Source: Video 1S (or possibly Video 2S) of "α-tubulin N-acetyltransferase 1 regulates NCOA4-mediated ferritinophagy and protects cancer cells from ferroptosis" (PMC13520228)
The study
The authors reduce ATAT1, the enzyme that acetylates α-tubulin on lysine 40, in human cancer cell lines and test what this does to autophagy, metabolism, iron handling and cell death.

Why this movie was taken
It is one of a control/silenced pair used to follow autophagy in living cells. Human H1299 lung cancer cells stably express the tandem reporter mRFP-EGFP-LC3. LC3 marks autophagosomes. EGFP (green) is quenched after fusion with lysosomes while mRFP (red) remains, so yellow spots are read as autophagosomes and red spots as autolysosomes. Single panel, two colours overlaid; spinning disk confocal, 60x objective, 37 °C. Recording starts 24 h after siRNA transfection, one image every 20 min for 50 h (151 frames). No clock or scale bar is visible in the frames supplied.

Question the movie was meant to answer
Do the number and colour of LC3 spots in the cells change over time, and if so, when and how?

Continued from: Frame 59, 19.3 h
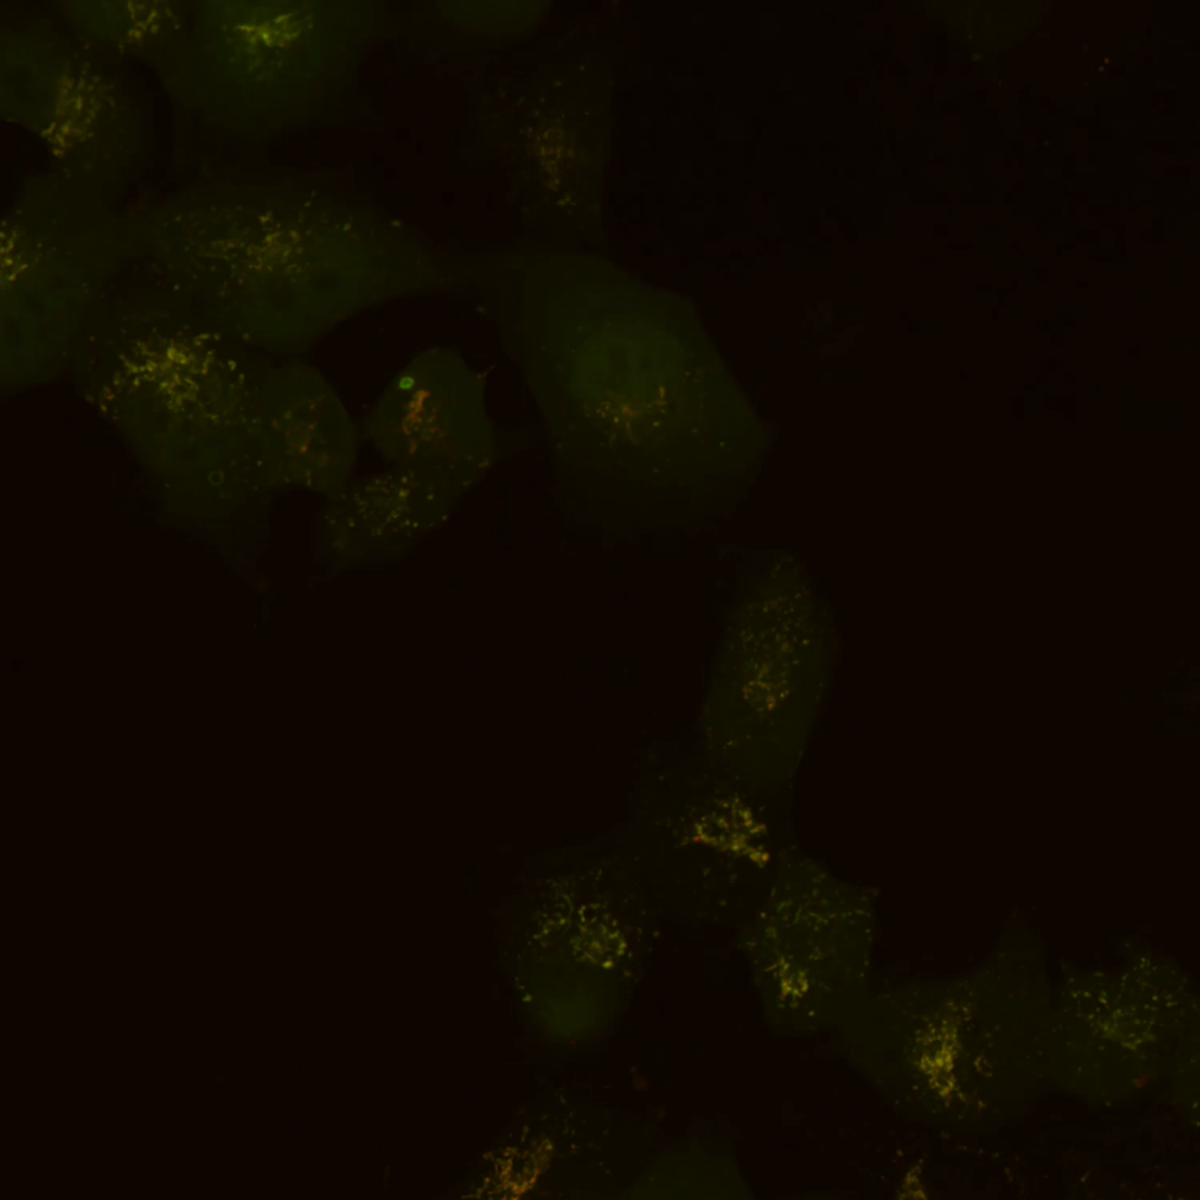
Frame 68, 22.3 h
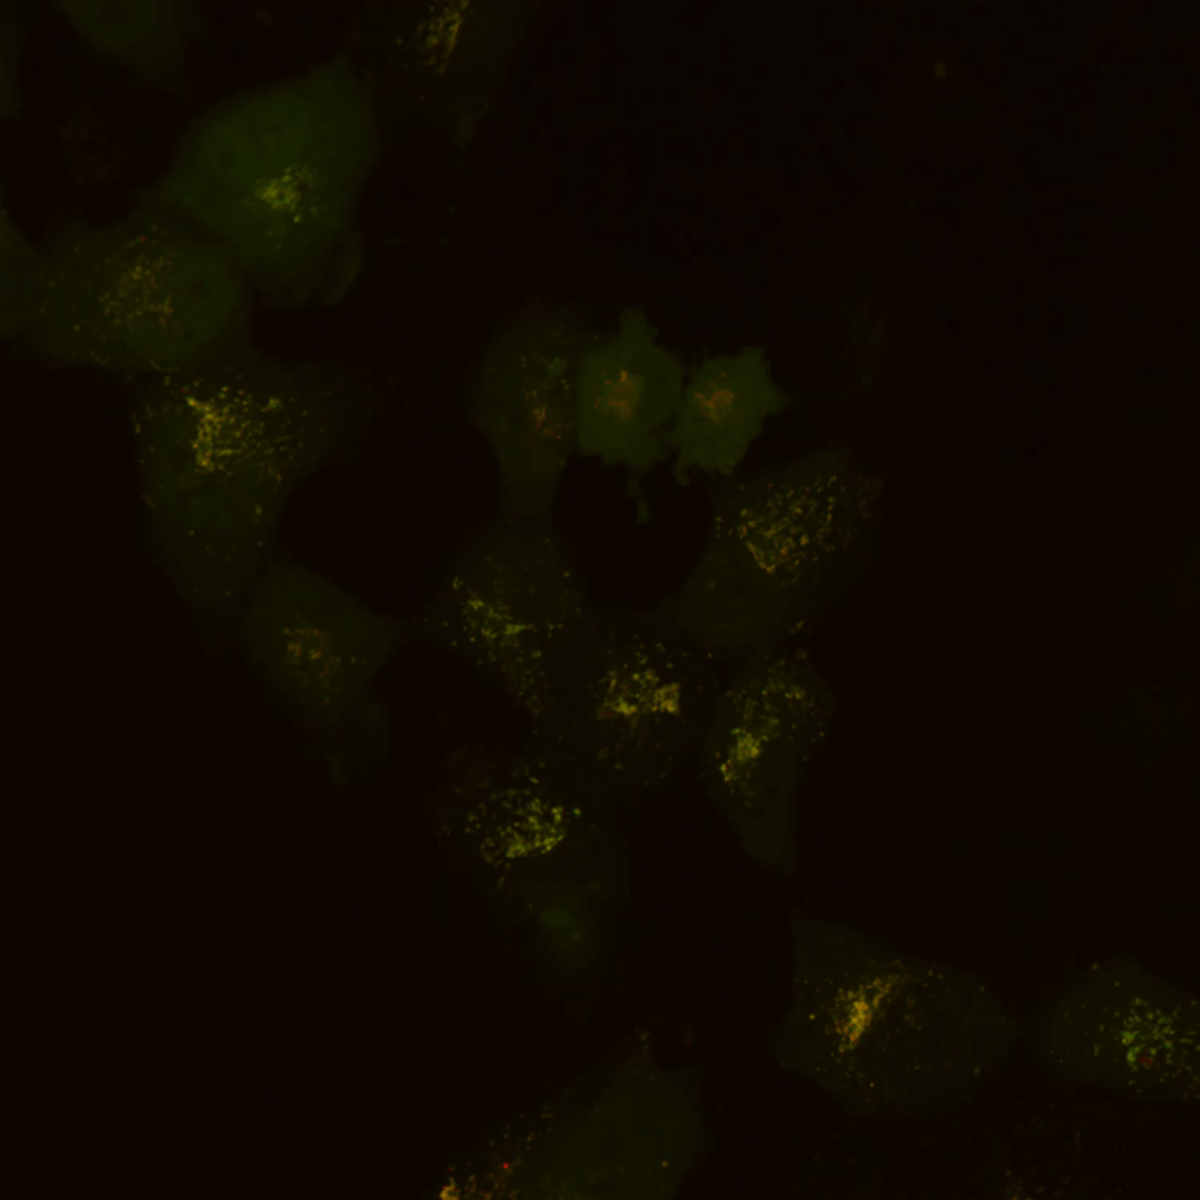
Another cell divides, and both daughters quickly regain a compact LC3 cluster. The large cell to the right of the upper group still has mixed spots at 20.7 h, contracts with coarse, scattered spots by 21.0-21.3 h, and is a smooth sphere with few distinct spots at 22.0 h. By 22.3 h it has become two ruffled daughters, each with a central, mRFP-rich cluster. These are probably inherited autolysosomes, gathered again as microtubules rebuild around each centrosome. The daughters' stronger haze probably reflects their compact, thicker shape rather than LC3 leaving membranes.

The EGFP-rich ring in one earlier daughter persists as a bright focus to about 21.3 h, then fades to a weak spot at 21.7-22.0 h and is barely visible at 22.3 h. It may be acidifying, being cleared or leaving focus.

Elsewhere the LC3 load is still creeping up: the lower trio keeps dense, mostly dual-signal clusters, while the neighbour below drifts modestly toward mRFP. Migration brings the other earlier daughter and the tall cell together with the trio, linking the two groups.

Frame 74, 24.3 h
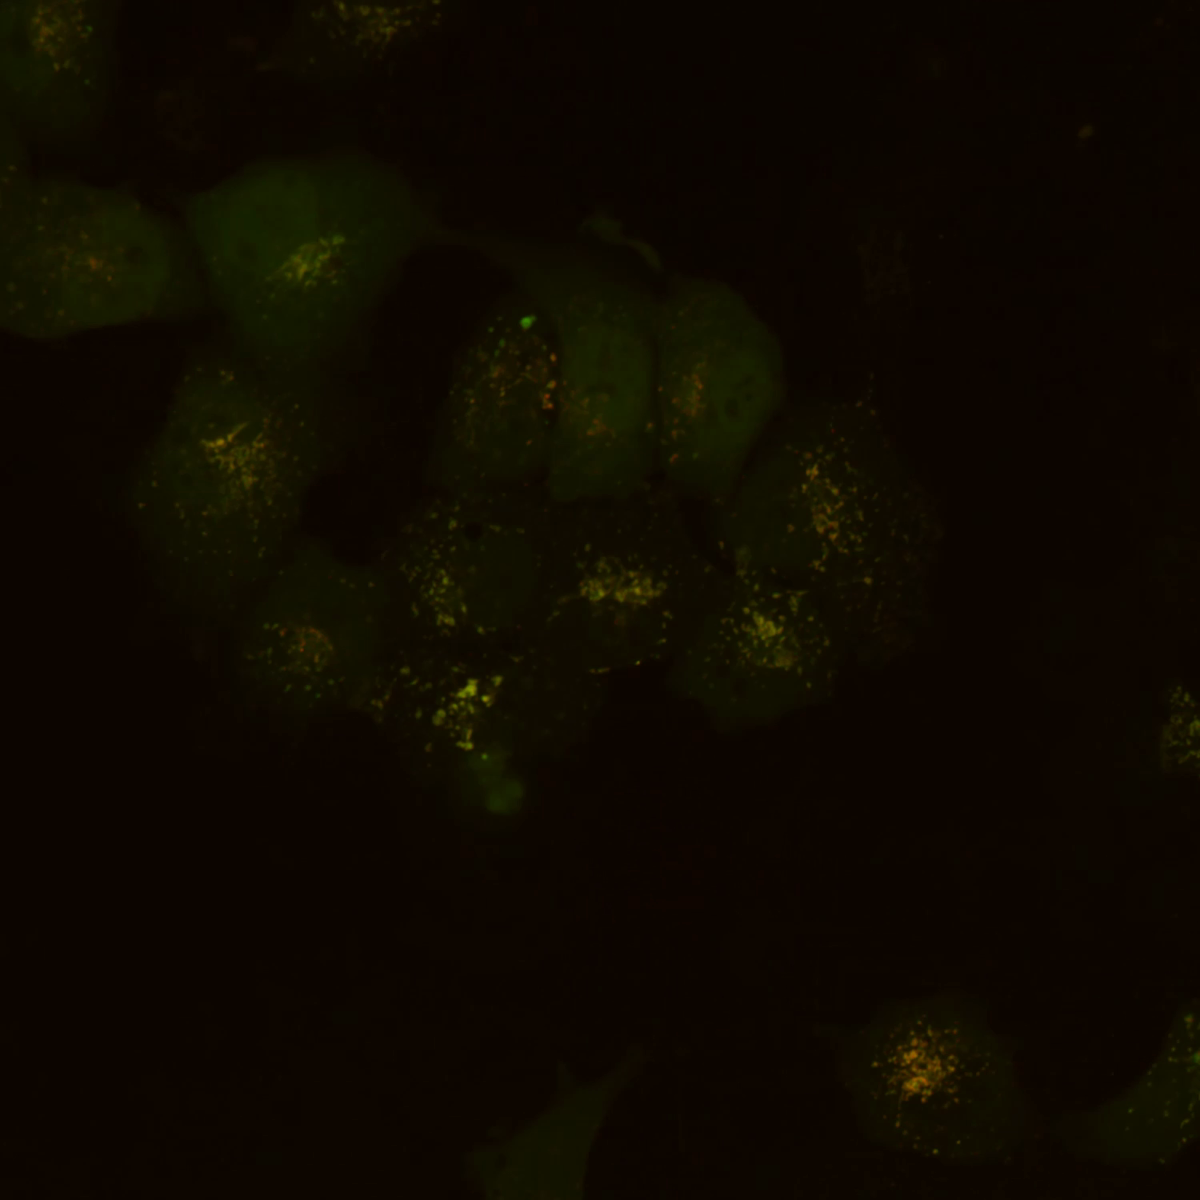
The new daughters are settling back into interphase while the cells around them draw into one sheet. They lose their ruffles within about 20-40 min and spread into smooth, elongated cells alongside their neighbour. Their haze dims and their mRFP-rich clusters loosen, which supports the earlier reading that compact, thick shape made them look bright. The gap beneath them closes by about 23.0 h as cells push in from both sides.

LC3 maturation now differs from cell to cell. The isolated lower cell's cluster rounds up and becomes more mRFP-rich, extending its earlier drift and suggesting that more EGFP is being quenched in autolysosomes. In contrast, the lowest cell of the group gathers fewer, coarser dual-signal spots, perhaps through clustering or fusion without full acidification. A small, blurred, spot-poor body clings to this cell; it may be the small cell that lifted off earlier.

The daughters' neighbour again shows its EGFP-rich focus from 22.7 h, beside enlarging mRFP-rich spots. This is very probably the ring-bearing daughter, so the focus had only left the focal plane rather than acidified or been cleared.

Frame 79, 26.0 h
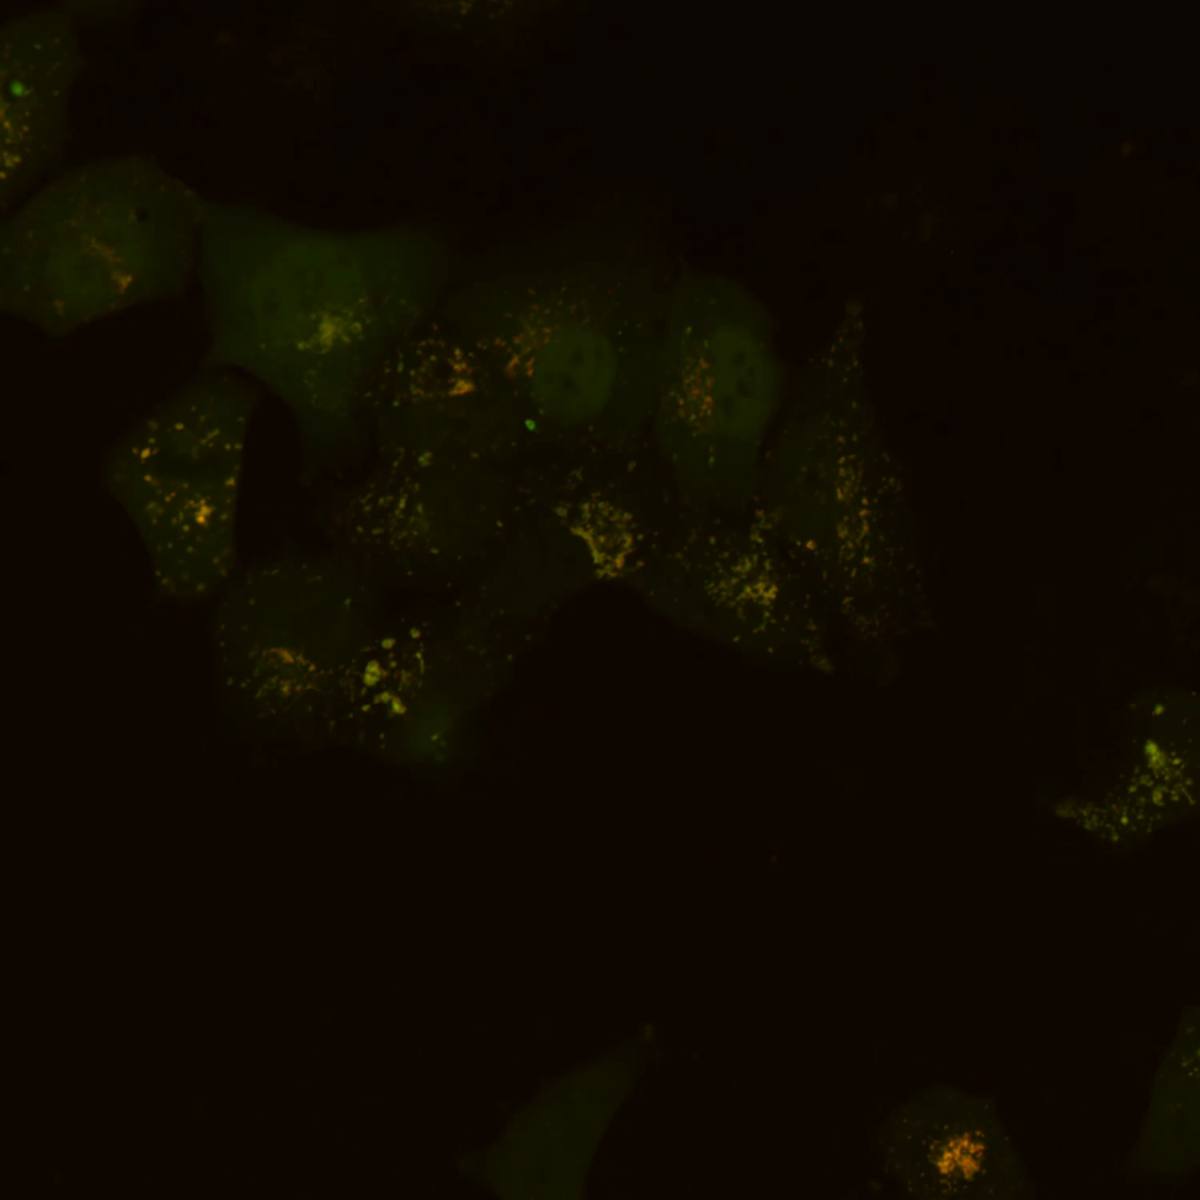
The left cell of the group appears to be entering mitosis. Its loose cluster draws into an mRFP-rich bar by 25.7 h; by 26.0 h the cell has contracted, its haze is stronger and coarse spots are scattered throughout it, as in earlier mothers. The bar may reflect separating centrosomes carrying their organelles apart, and the scatter the loss of the interphase microtubule array, but division is not yet visible.

Acidification still differs between cells. The isolated lower cell packs its cluster tighter and more mRFP-rich, consistent with continuing autolysosome maturation, while the group's lowest cell gathers dual-signal LC3 into larger, rounded bodies and a cell entering from the right is also filled with EGFP-retaining spots. The daughters' neighbour keeps its EGFP-rich focus even among mRFP-rich spots through 25.7 h, so proximity to acidic compartments has not quenched it; a similar focus lies apart from them at 26.0 h, so it has probably moved. Across the field the LC3 load has kept rising: spots are about two and a half times as dense as at the start, and mRFP now slightly exceeds EGFP in them.

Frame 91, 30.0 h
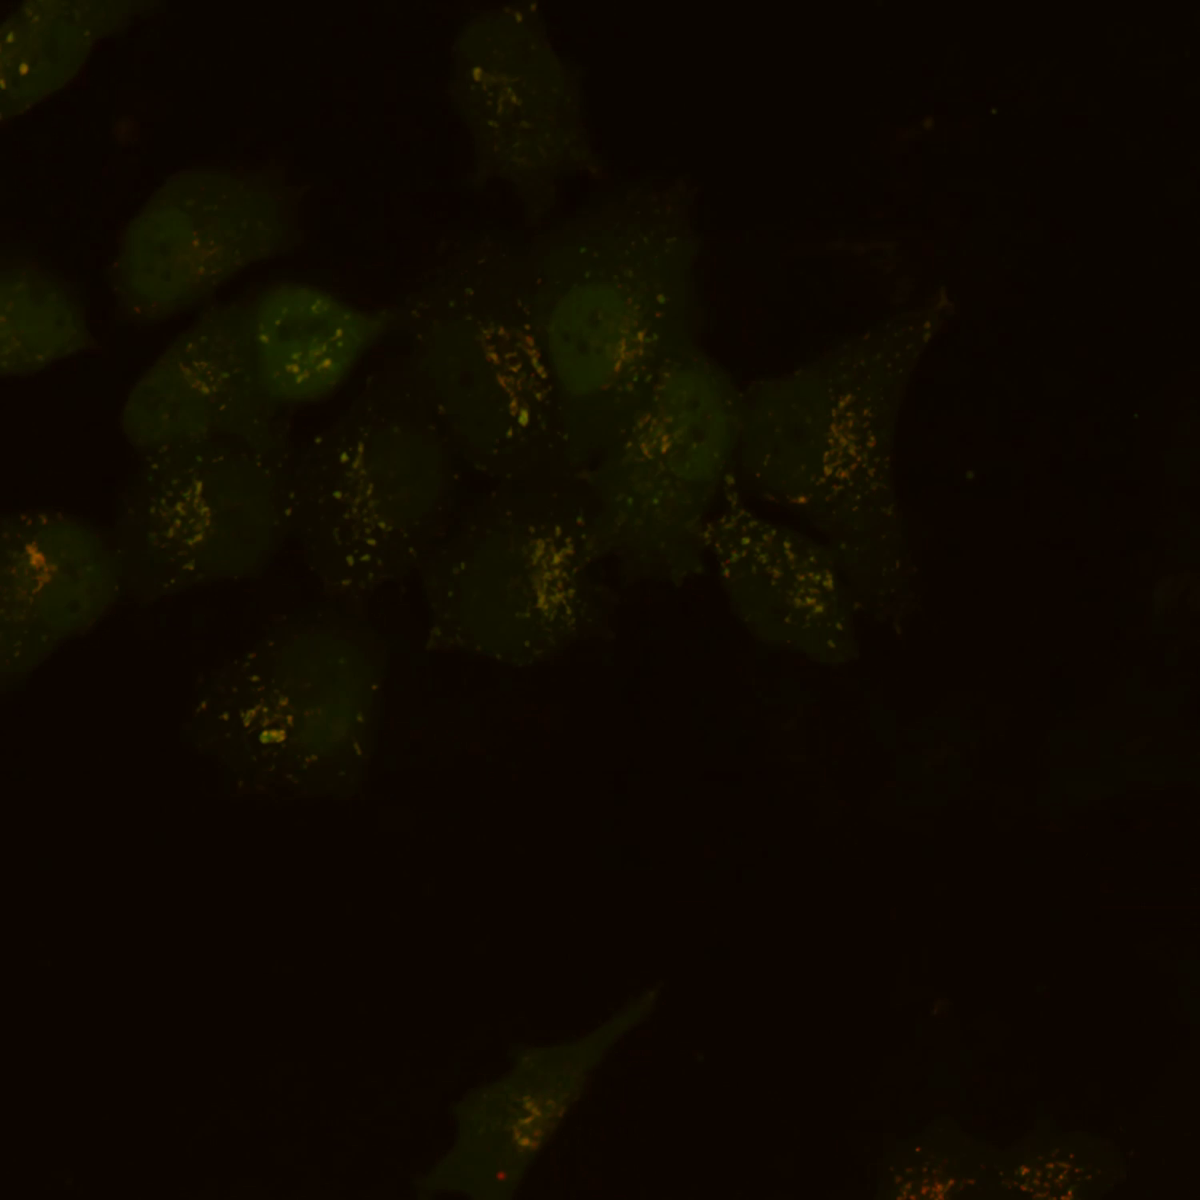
Mitosis is again sorting LC3 organelles in several cells. The left cell does divide, as suspected: at 26.7 h it is round, with coarse spots around a clear centre that probably holds the chromosomes, two small daughters lie apart by 27.0 h, and by 27.3 h they have small mRFP-rich clusters. Its upper neighbour rounds at the same time and probably divides too, leaving a small cell and a likely sister at the field edge. These daughters' spots stay mostly mRFP-rich as they spread, so acidified compartments evidently survive division. By 30.0 h the bright, diffuse cell has contracted around a dark central bar, which fits a metaphase plate.

The long-lived EGFP-rich focus stays intense to 28.0 h, then dims toward dual signal among mRFP-rich spots, if it is the same body. Partial acidification or fusion with autolysosomes could explain this, as could focus. A dark vacuole lies within that cell's mRFP-rich cluster from 26.7 to 29.7 h. The group's lowest cell likewise has fewer swollen dual-signal bodies. Most undivided cells still hold mixed clusters, but a slow population-wide shift toward autolysosomes has begun: EGFP falls in the spots while mRFP does not, although spots remain about as dense.

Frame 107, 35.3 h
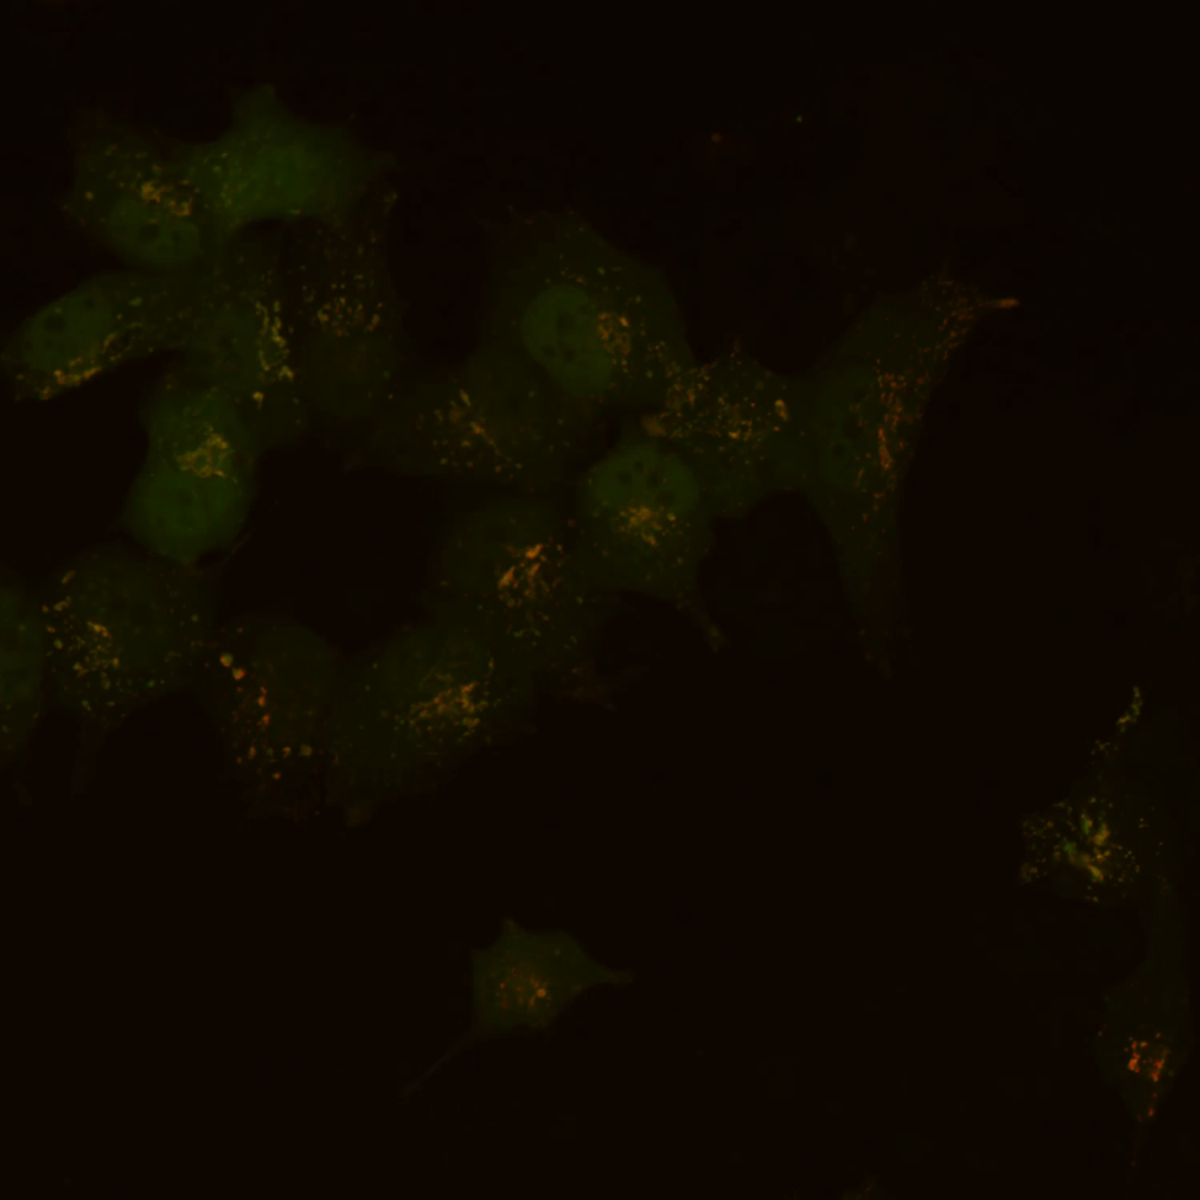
The suspected metaphase cell completes division: by 31.0 h two bright, compact daughters have separated, still joined by a thin tether at 31.7 h. They reorganise LC3 differently. The lower daughter builds a dense, mostly dual-signal perinuclear cluster by 34.3-35.3 h, probably as its microtubule array re-forms, while the upper stays mainly diffuse with few, small spots. Unequal inheritance or a difference in focus could explain this.

Acidification advances in most cells: mRFP rises from about 58% to about 62% of spot signal, mainly because spots lose EGFP, while spot density holds. The group's lowest cell exchanges its swollen dual-signal bodies for scattered, coarse, more mRFP-rich ones, suggesting that those compartments can eventually mature. The long-lived EGFP-rich focus is visible to about 32.7 h, then becomes indistinguishable within an mRFP-rich cluster, which strengthens the case for late fusion or acidification. A cell entering from the right keeps abundant EGFP-retaining spots, so the change is shared but not synchronous.

Migration opens a gap within the sheet, and the isolated lower cell contracts by 35.3 h, leaving thin processes.

